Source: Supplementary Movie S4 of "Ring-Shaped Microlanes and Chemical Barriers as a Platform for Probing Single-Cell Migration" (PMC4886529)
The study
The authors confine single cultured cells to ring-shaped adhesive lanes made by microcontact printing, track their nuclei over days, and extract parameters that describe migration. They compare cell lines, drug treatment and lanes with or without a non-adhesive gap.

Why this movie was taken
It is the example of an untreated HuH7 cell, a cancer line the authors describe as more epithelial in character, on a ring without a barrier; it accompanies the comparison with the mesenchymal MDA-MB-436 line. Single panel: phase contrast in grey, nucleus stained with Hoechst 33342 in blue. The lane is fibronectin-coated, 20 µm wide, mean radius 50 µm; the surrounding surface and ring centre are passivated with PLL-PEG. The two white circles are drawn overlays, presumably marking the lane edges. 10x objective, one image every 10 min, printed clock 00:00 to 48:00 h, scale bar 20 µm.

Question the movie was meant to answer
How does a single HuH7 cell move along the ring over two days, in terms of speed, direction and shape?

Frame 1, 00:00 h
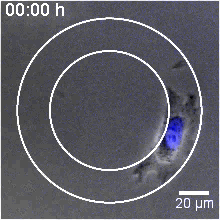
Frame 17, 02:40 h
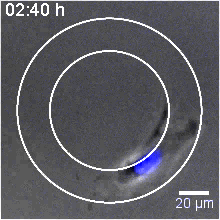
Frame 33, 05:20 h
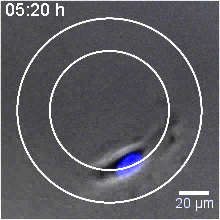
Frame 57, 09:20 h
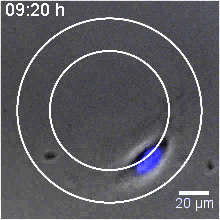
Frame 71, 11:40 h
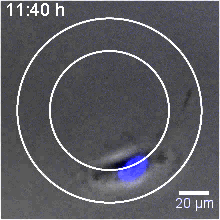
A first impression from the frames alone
The same cell travels clockwise with two opposite body plans, and only one of them persists. Seen: in the first run the nucleus lies toward the leading end and the cell drags a long tail. At 04:00 roughly 55° of cell lies behind the nucleus and about 35° of visible cell ahead, by eye. In the last run the order is inverted: a long, dark sheet filling the lane lies ahead and a short, compact rear lies behind. The early front shows no comparable dark sheet. The tail-dragging form slows and reverses within about 8 h, while the sheet-led form lasts 14.5 h to the end. The notes measure the late asymmetry but do not contrast it with the earlier run in the same direction. Inference: the cell may have switched between two migration modes, perhaps a contractile, tail-anchored one and a lamellipodium-led one, so persistence would depend on cell state as well as direction. Caveats: the early front limit is faint, and compression blocks affect the dark sheet.

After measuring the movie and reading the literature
Tail-heavy early stall, then a broad-fronted run
In the only liver cancer cell filmed, an early trip round the ring slowed as the cell's rear end fell behind, whereas about a day later the same cell moved steadily for nearly 15 hours behind a broad dark front; why it changed is untested.

What is untested comes first: no marker of actin, myosin or adhesion, no inhibitor and no second HuH7 cell is available. Everything below concerns one cell, with one early and one late clockwise run.

The cell does show two shapes while going clockwise, but not from the start. In its first two hours it reaches further ahead of its nucleus than behind (56° against 36°), like the late cell (64/40), and front, nucleus and rear advance together at 8-9 µm/h. From about 3 h the order inverts, reaching 43/69, as speed drops to 3-5 µm/h. By 5-6.8 h the rear has stopped while the front creeps at 5 µm/h, so the cell lengthens. The tail-heavy shape therefore accompanies the slowing.

The strongest difference is the front. Late, 89% of the lane 30-50° ahead of the nucleus is clearly dark; early it is at most 16% (strips). Phase contrast cannot tell a missing early lamellipodium from a thin, bright one.

I read the first run as running down with its rear falling behind (about 55%). Several measurements go against extending this. The front slows too. Clear lengthening with slowing occurs in only 1 of 6 runs. Four of 5 short runs end tail-heavy, but one does not, and two turn tail-heavy without slowing. Before 33 h shape and speed are unrelated. The nucleus moves inward during 5-8 h, but a stretched-chord prediction fails in numbers, so tension is not shown.

Cell state was changing meanwhile: the nucleus enlarges over the first 16 h, and the Methods place a medium and dye change 2 h after seeding. Neither times the late run.

The other four movies, all MDA-MB-436, give front-heavy runs in three and a clear tail-heavy run in one (S5). They do not support shape as a predictor of run length: S1 has a 1.3 h front-heavy run and S5 a 5 h tail-heavy one; S2 and S3 runs meet barriers.

The source paper describes the late shape as its polarised run form and links shape to motion, for MDA-MB-436. Its HuH7 run time of 3.4 h makes the late run, nearly 15 h, unusual, but it is one event and would have been excluded from that fit. The nearest opened paper describes spontaneous switching between lane states in single cells. What remains is a new example in one HuH7 cell; a lasting switch of migration mode is not shown.

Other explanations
1. Slow change of cell state (spreading, growth, cell cycle, recovery from seeding): about 50% as a contributing cause, compatible with the best explanation. For: Methods say medium was exchanged and Hoechst added 2 h after seeding, so the start may be recently spread cells (inference; the delay to frame 1 is not given). Nuclear area rises from about 170-200 to about 300 µm² by 16 h, and by 60-84% at the four highest of five fixed thresholds. Against: area plateaus about 17 h before the late run; dye uptake could affect the lowest-threshold areas.

2. A true switch between a contractile tail-anchored mode and a sheet-led mode that sets persistence: about 12%. For: the dark sheet (89% against at most 16%); 4 of 5 short runs end tail-heavy and the one long run does not. Against: the early run begins front-heavy; the late run also drifts down (0.63 to 0.58); no shape-speed relation before 33 h; S1's short front-heavy run. S3 front-heavy runs of about 4 h are weaker evidence because barriers end them.

3. Failing front rather than stuck rear: about 20%. The front slows from 9.0 to about 5 µm/h.

4. Imaging: about 10% for the body asymmetry, more for the front's exact limit. Phase contrast depends on thickness and focus, so an early lamellipodium may be thin and bright. The early rear edge lies near a masked debris streak.

5. Chance. HuH7 run time is 3.4 h; a run of 14.8 h or more has about a 1.3% chance per run if exponential. It is one event, and the paper's rule would have left it out because it starts less than 20 h before the end.

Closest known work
Nearest: PMC11062138 (review, opened in passages): single MDA-MB-231 cells on lanes switch spontaneously between moving-steady, moving with oscillating back, and spread states, followed by front, nucleus and back positions, with stick-slip/clutch models. Same: one cell changing lane state, with states differing at the rear. Differs: cell line, 10-60 min oscillations. Left as new: only that one HuH7 cell had a tail-heavy stall and, about a day later, a broad dark-fronted run in the same direction.

PMC4886529 (source, opened): same rings, same polarised run form and shape-motion link; tail-heavy phase and HuH7 shape not described.

PMC7153896 (short lanes, opened): dark leading rim, retracting tail, rounding, repolarising; differs because lane ends force reversal.

PMC10449835 (not opened, abstract seen): keratocytes switch modes with lamellipodium structure; no lane.

PMC10881163 (not opened, abstract seen): fibroblast narrow-tail discontinuous against keratinocyte broad-front persistent migration; between cell types.

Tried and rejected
Taut-chord geometry: an earlier match used hand-picked ends; with measured ends it fails (predicted 29-30 µm, measured 35.5-40.7). Raw nuclear mask: overlay artefact; the apparent doubling of area is inflated. First rear-edge estimate: stuck on debris near -10° (75-90°), masked to 63-69°. Rule that tail-heavy runs are short: S5 has a 5 h tail-heavy run, S1 a short front-heavy one. Rule that leading fraction tracks speed: absent before 33 h. Several fractions in S2, S3 and S5 depend on threshold (S5's 10 h run 0.45-0.59). Duplicate frames: none.

